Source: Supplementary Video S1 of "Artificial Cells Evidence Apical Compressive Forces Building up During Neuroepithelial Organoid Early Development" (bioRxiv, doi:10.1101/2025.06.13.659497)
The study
The authors make neuroepithelial (early cerebral) organoids from human induced pluripotent stem cells and study the mechanical context of their early development. They follow the mechanosensitive protein YAP and, in other experiments, embed cadherin-coated oil microdroplets ("artificial cells") in the organoids.

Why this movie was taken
It is part of the basic description of organoid development, at days 2-3 after neuroectoderm induction. The caption mentions no artificial cells or drug. In the protocol, embryoid bodies get induction medium at day 0 and differentiation medium with Matrigel at day 2, in ultra-low attachment wells. One organoid is filmed in a single transmitted-light (bright-field) panel; there is no fluorescent marker. The printed clock runs from 2022-12-09 13:26 to 2022-12-10 12:42, about 23.3 h. The frame interval is not stated; many frames in the file are repeats. Scale bar 100 µm.

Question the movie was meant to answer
Do the size, overall shape and surface outline of the organoid change over this day of culture, and if so, how and when?

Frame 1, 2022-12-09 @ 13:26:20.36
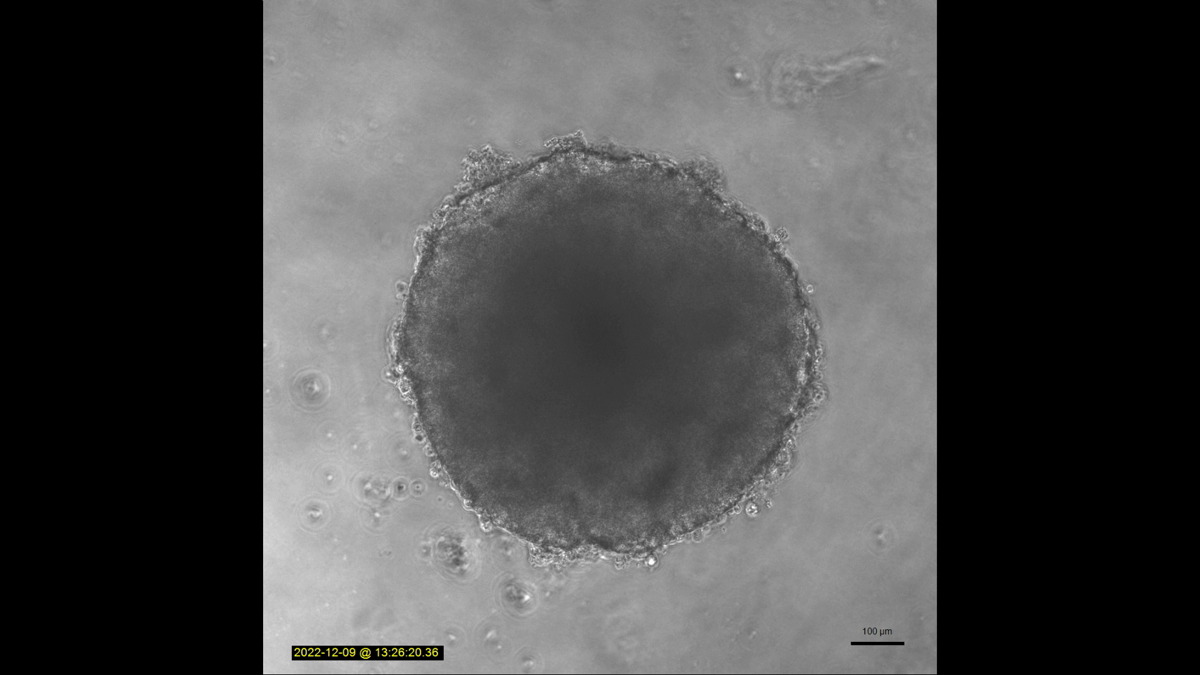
This organoid is a ball of many thousands of human iPSC-derived cells that induction medium has pushed toward neuroectoderm. In such cultures generally, cadherin junctions and cortical actomyosin hold the cells together and give the aggregate a surface tension that rounds it up. As neural fate sets in, outer cells polarise into a pseudostratified neuroepithelium, and Matrigel, added here at day 2, supplies laminin-rich matrix that supports this polarity and later budding. Growth by division, epithelial tension and matrix adhesion therefore compete to set the organoid's size and outline, which is what the day of filming will follow.

At the start, cohesion appears to dominate: the organoid is a compact, nearly round body, roughly 750-800 µm across, with no deep folds or buds. Its centre transmits little light because the cell mass is thick, so lumens or a dying core cannot be judged. A fairly continuous boundary separates the packed tissue from a ragged coat of small round cells and granular clumps, thickest in a few patches. These are probably dead or poorly integrated cells shed from the aggregate, a common sight at this stage, with similar bodies loose nearby. No clear translucent epithelial rim is visible yet, though an early one could be hidden by the coat and the tissue's opacity.

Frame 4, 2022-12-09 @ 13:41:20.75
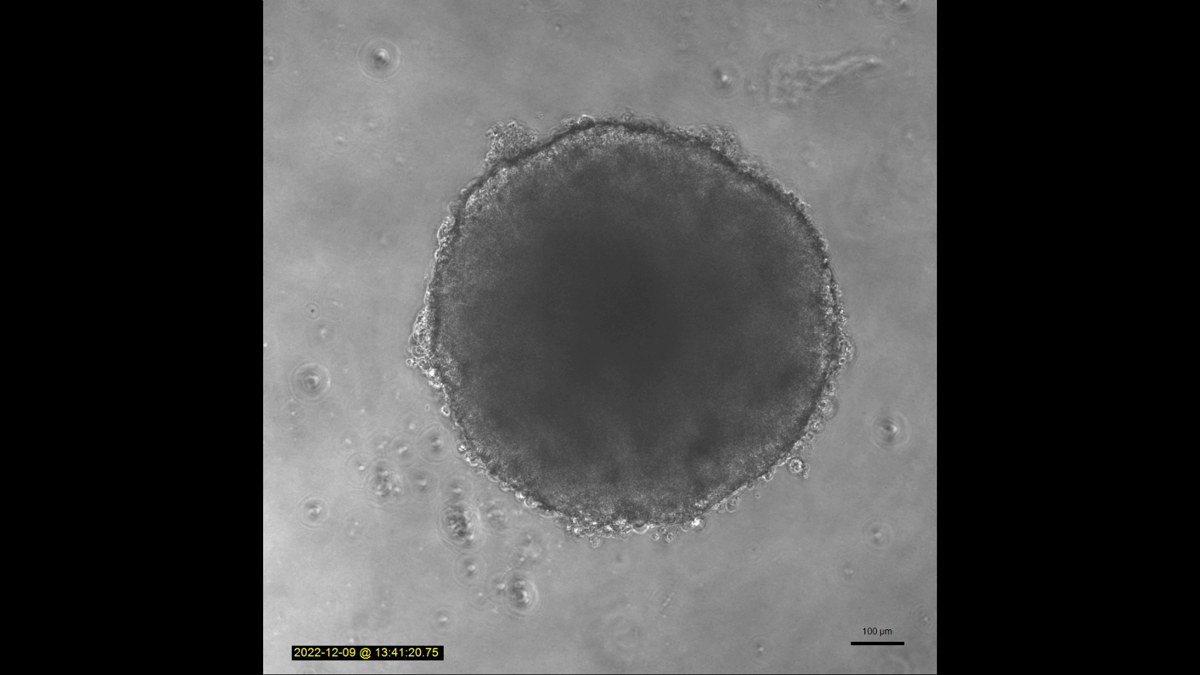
The organoid holds its form over these 15 minutes but moves bodily. It shifts by roughly 70-80 µm and turns a few degrees, while the streak of material and some of the loose bodies nearby stay almost in place, so this is not simply the stage or field shifting. That is too fast for a cell mass this size to crawl. It was probably carried by settling or convection in the freshly mounted well, and it is not firmly anchored to the plastic or held by the Matrigel.

Its diameter stays near 765 µm, within measurement error, and its outline nearly round, so cohesion and surface tension still set the shape. Growth would hardly show this soon, because human pluripotent-derived cells generally take most of a day to divide. The loose coat travels with the tissue. One flank now shows a thicker patch and one upper tuft looks flatter, which a slight roll could explain as well as cell shedding or rearrangement.

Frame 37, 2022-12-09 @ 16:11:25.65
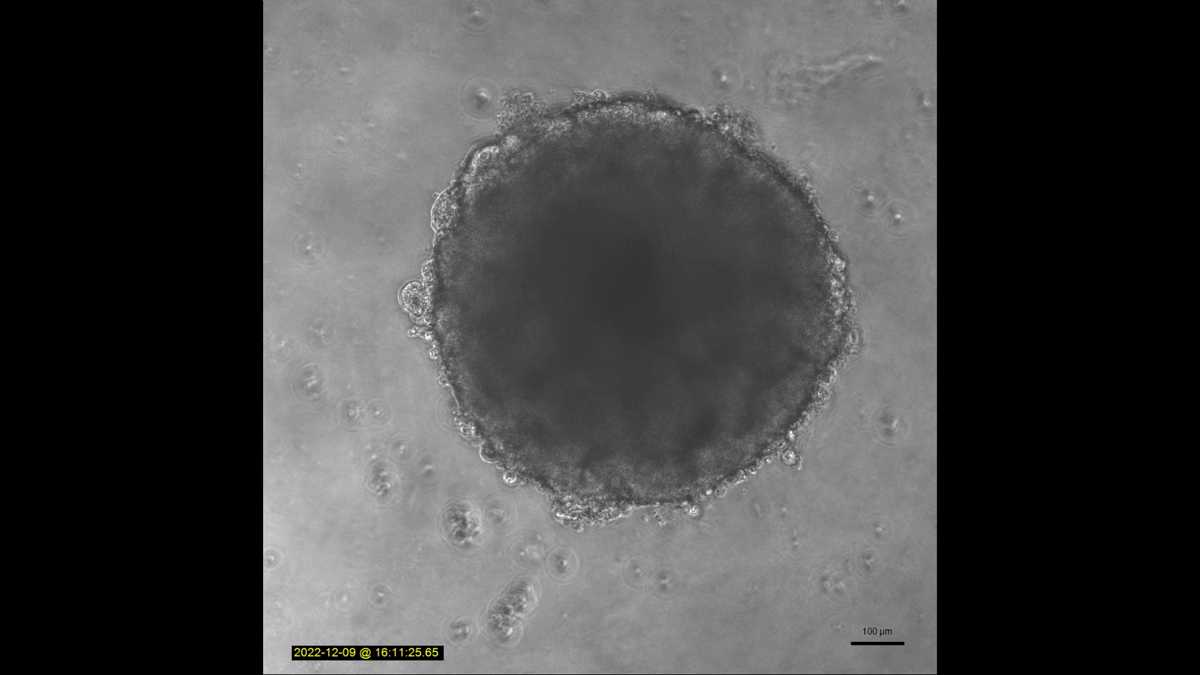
The organoid barely changes in size, but its surface is starting to reorganise locally. On one flank the granular coat gathers into smooth-edged domes: one knob about 70 µm across now stands clear of the tissue, with broader swellings next to it toward the upper tuft. They appear within the first hour and then persist while neighbouring stretches stay thin, so rearrangement now explains the earlier thickened flank better than a simple roll. Probably these are adherent cells sorting and rounding up under their own cohesion. Small outgrowths of surface cells, or blistering of dying material, remain possible; they are too small and superficial to call neuroepithelial buds.

The body measures about 775 µm, a gain of only 1-2%, which is small but rises steadily from frame to frame, as slow growth would. Its outline becomes slightly more angular, hinting at uneven tension or a changed viewing angle. It drifts and turns far more slowly than before, consistent with settling after mounting.

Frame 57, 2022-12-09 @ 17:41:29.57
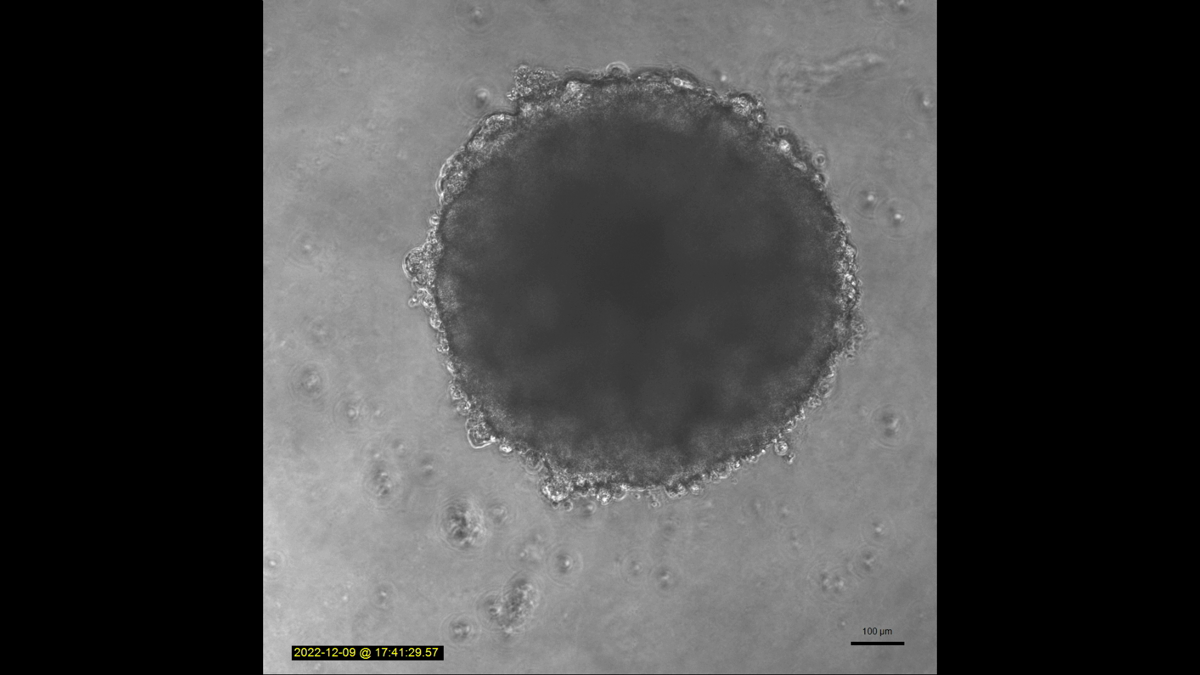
The organoid's outer cells now remodel around much of the perimeter while the body grows only slowly. The upper shoulder, earlier a fairly even edge with a loose tuft, breaks into a chain of smooth lobes tens of micrometres wide, starting within the first half hour and clearly scalloped after an hour. Another small knob enlarges on the lower flank. The first knob loses its rounded, stalked form by about 17:11 and becomes a broader-based bump, though it projects almost as far as before.

That change suggests a cohesive clump spreading its base on the tissue as adhesion outweighs its own rounding, so part of the coat is probably living and adherent. A blister of dying material losing tension could look similar, and slow drift with a few degrees of turning may bring some lobes into profile.

The body measures about 785 µm, some 1% more than at 16:11 and nearly 3% more than at the start, so slow expansion already accompanies the local rearrangement. No layered epithelial rim or deep fold has appeared, so the scalloping cannot yet be called neuroepithelial budding.

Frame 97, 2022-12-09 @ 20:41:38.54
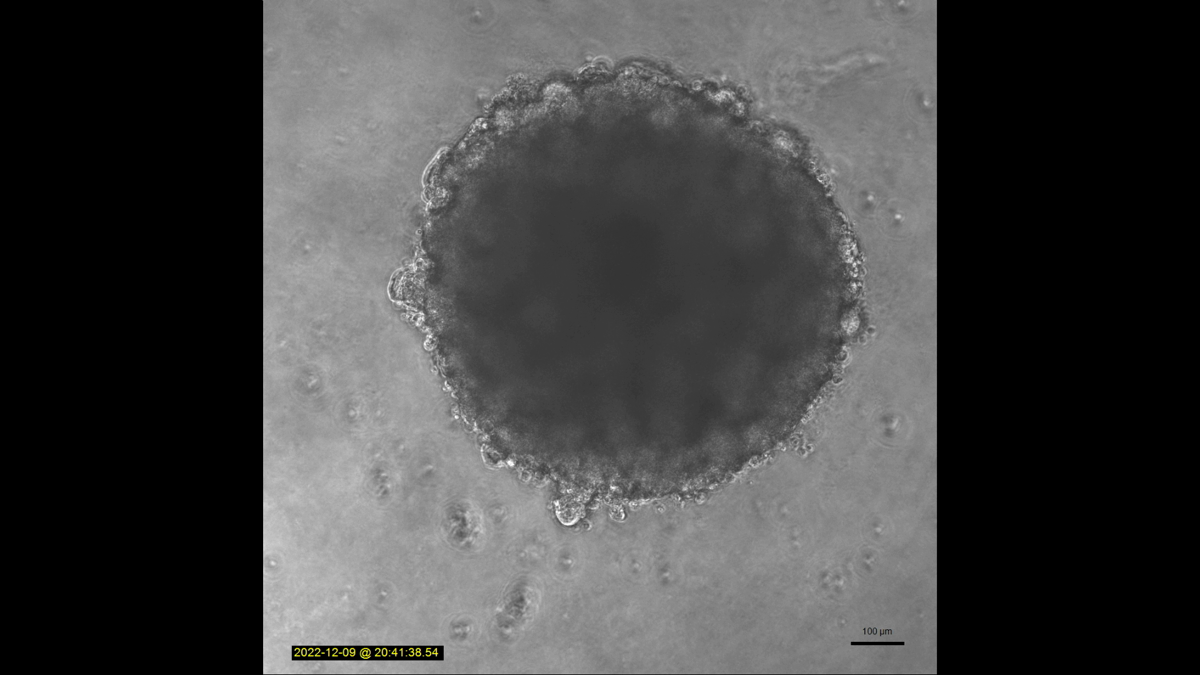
The organoid enlarges a little faster than before. Its dense body widens from about 785 to 805-810 µm over three hours, gradually, while loose bodies nearby stay put. That 3% rise in diameter would mean roughly 10% more volume if the body enlarged as a sphere. Asynchronous division with cell growth could supply much of this, but no mitoses are resolvable, and slight flattening, fluid uptake or coat cells joining the body could add to it.

The edge continues to remodel as the body expands. The ragged upper tuft sinks into a lower, lobed contour, supporting adherent material being drawn into the surface, though slow turning contributes. The first knob swells again into a smooth dome, so its earlier loss of shape was not lasting incorporation; another rounds up at the lower edge. On the upper flank, one of the domes formed in the first hour persists as a granular lobe bounded by a thin smooth arc, perhaps a cell sheet or a fluid-filled blister. The overall form remains near-spherical, so cohesion still dominates; no layered neuroepithelium is discernible.

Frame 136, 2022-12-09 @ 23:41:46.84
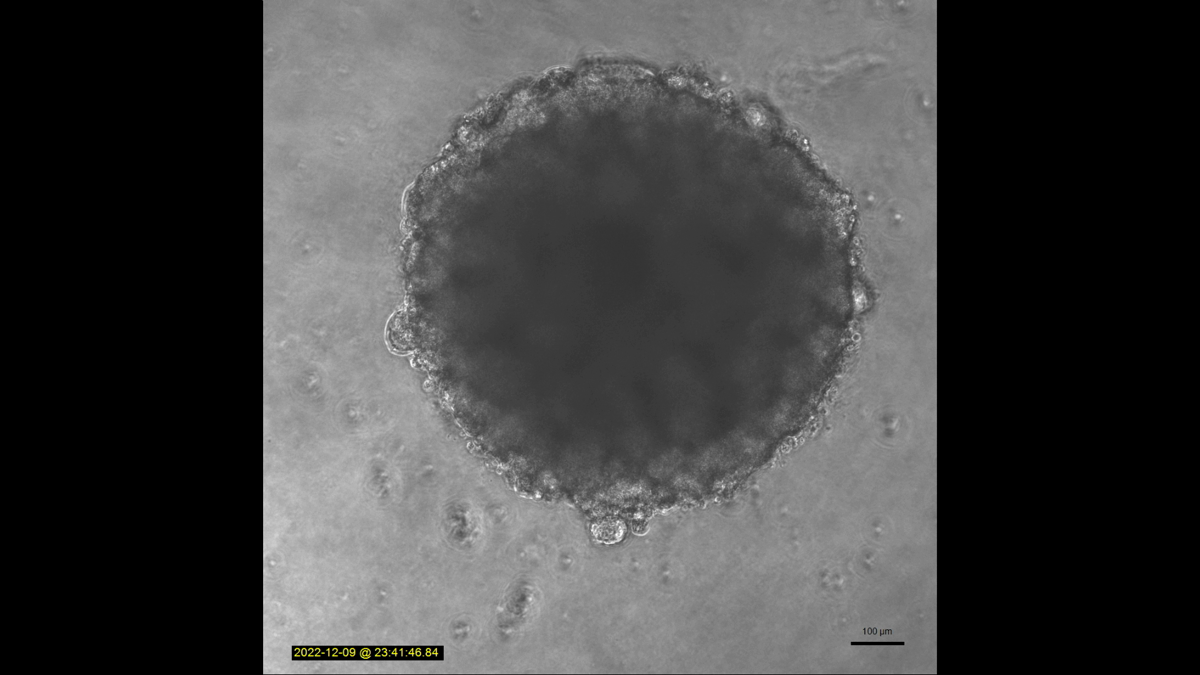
The organoid keeps growing, and its surface becomes more continuous in some places and rougher in others. Its body widens from about 808 to 838 µm, a further 3-4% in diameter, or roughly 11% in volume if it is expanding as a sphere. Cell growth and division probably drive much of this, although flattening or fluid uptake could contribute.

The whole organoid also turns about 10°, carrying its surface landmarks with it, so apparent travel of the knobs along the rim is not cell migration. Following them through this turn shows real remodelling: the arc-bounded lobe on the upper flank flattens into the contour, and a longer arc forms near the top. This fits cohesive cells spreading and joining a more continuous surface. The shoulder beside it stays scalloped, however, and loose cells still coat the lower flank. The lower clump does the opposite of spreading, rounding by about 22:11 into a granular ball on a narrow base, some 70 µm wide, perhaps being extruded.

The rim also lets more light through, and a lighter granular band now lies beneath the upper and lower edges. It could be an early epithelial rim, but thinner tissue there would look the same, and no layering or lumen is resolved.

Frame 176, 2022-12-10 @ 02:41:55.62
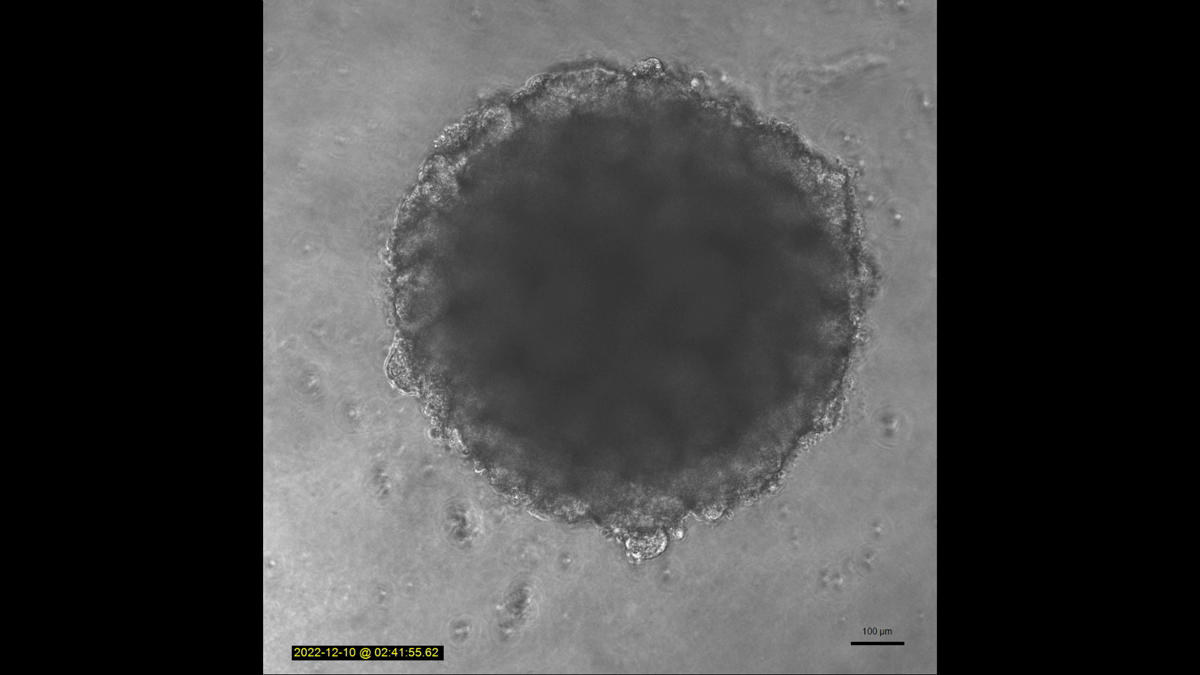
The organoid keeps enlarging at about the earlier pace, and its margin stays pale and extends around more of the rim. Its body gains another 3-4% in diameter, to roughly 865-870 µm, while its overall form stays round. The pale granular band now also shows along the first knob's flank, joining the stretches beneath the upper and lower edges, with a rounded lobe some 80-100 µm across emerging there from about 01:11. This fits outer cells organising into an early neuroepithelium, but no layer or lumen is resolved. A flattening body would also thin its edge, and would make diameter overstate volume gain.

The organoid turns a further 7-9° in the same direction, carrying its landmarks along. Meanwhile the first knob again settles into a low, granular bump and the arc on the flank above merges into the contour. Cell spreading or blister collapse could explain both, but the turn may also have carried the knob partly out of profile. The lower clump stays attached and becomes less regular, so extrusion is not confirmed. A small new knob at the top shows that local rounding continues.

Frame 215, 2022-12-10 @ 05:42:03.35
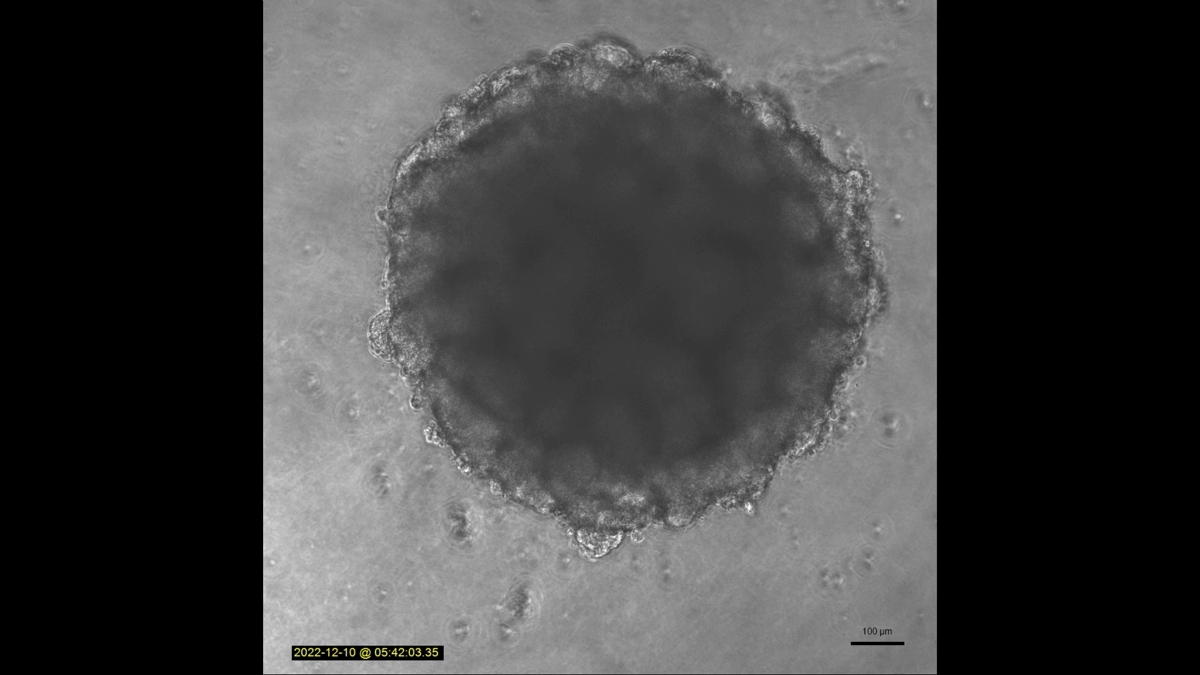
The organoid keeps expanding as a near-sphere, but its surface lobes again as it grows. The body widens in both directions from about 865-870 to roughly 895-900 µm, close to the earlier pace, probably mostly through cell growth and division, with flattening or fluid uptake still possible contributors.

The smooth arc at the top bulges from about 03:11 and becomes a row of domes some 60-100 µm wide that persist, so the earlier smoothing was local and reversible. They contain translucent granular material continuous with the pale margin, which fits growing outer tissue bending outward; coat cells rounding up or a rolling view could look similar. That margin stays pale on the upper flank, but no epithelial layering or lumen is resolved.

The organoid now turns back by about 7°, reversing its slow turn and carrying its landmarks with it, mostly before 04:42. A cell-driven steady rotation would not reverse like this, so passive rocking on a soft or uneven support is more likely. The flank knob rounds again into a smooth-edged dome by 03:56, partly perhaps because this return brings it back into profile. The lower clump broadens its base, weakening the case for extrusion.

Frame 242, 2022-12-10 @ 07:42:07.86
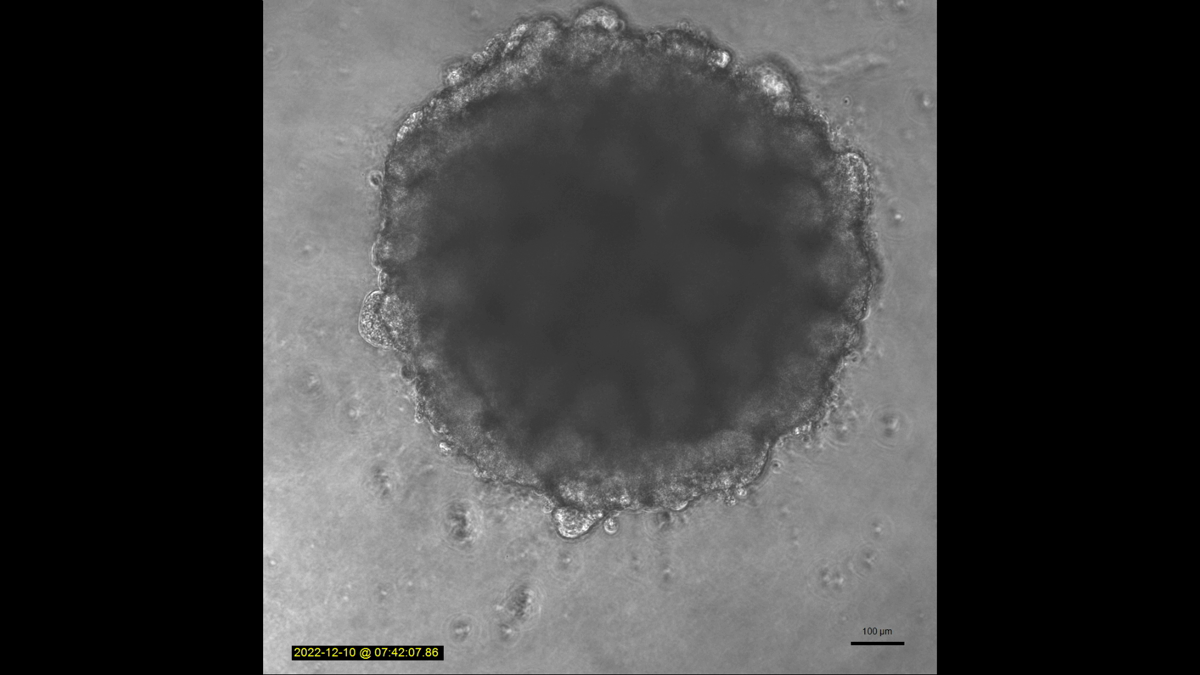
The organoid keeps enlarging, and its outer tissue now bulges into separate lobes. The body reaches roughly 920-930 µm, about 2-3% wider in two hours, still near-spherical. Several domes at the top grow taller, with sharper notches between them. By 06:42 a translucent lobe swells clear on the upper shoulder, and the flank knob spreads to about 100 µm along the edge. Between 07:12 and 07:42, a small round tuft on the opposite flank becomes a longer, smooth-edged lobe.

This fits outer tissue growing and buckling outward between pinned points, though blistering or coat cells rounding up could look similar. Rotation explains it poorly: the organoid mainly slides about 35 µm, fastest after 06:12, and its landmarks show no consistent turn. A slight roll remains possible.

Along the lower edge the ragged coat thins to a cleaner border over a broader pale band, consistent with a forming epithelium, but no layering or lumen is resolved. The lower clump stays attached.

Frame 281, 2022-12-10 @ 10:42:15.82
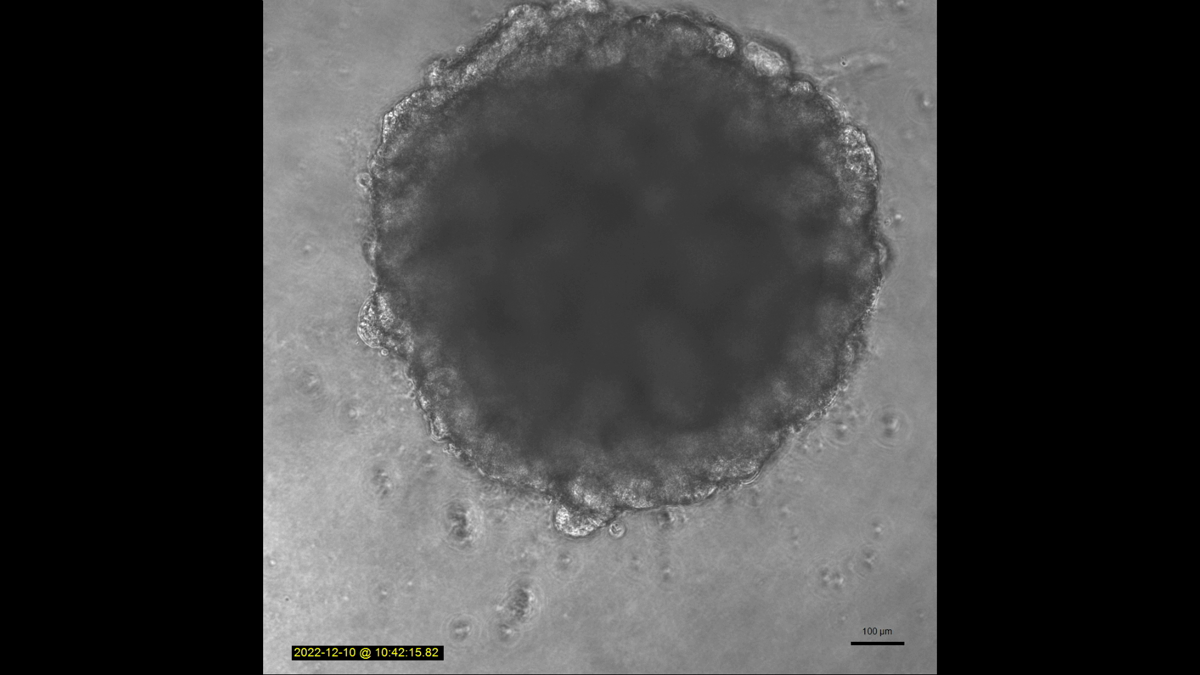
The organoid keeps expanding while its tissue fills in notches between lobes. The dense body widens from about 920-930 to 955-965 µm, nearly 4% in three hours, at or slightly above the earlier pace. Its top now meets the edge of view, so height is less certain, but the form still looks near-spherical.

On the upper shoulder, the gap between the translucent lobe and the flank lobe fills into a continuous convex arc, mostly by 09:12. The flank lobe turns from a smooth tongue into a broader granular mass merged with the rim, and the lower flank below it becomes a smoother curve as its notches shallow. Tissue growth probably stretches the outline while cohesive cells spread over the gaps. The turn of only 2-3° explains little of this, though a slight roll could contribute.

Beneath that flank, paler rounded patches separated by darker gaps persist, suggesting a lobed outer tissue, but no layering or lumen is resolved. Smoothing is not universal: the first knob, on the opposite flank, remains a smooth-edged granular dome about 100 µm along the edge, and a small new blister-like dome appears late on the flank below the lobe.

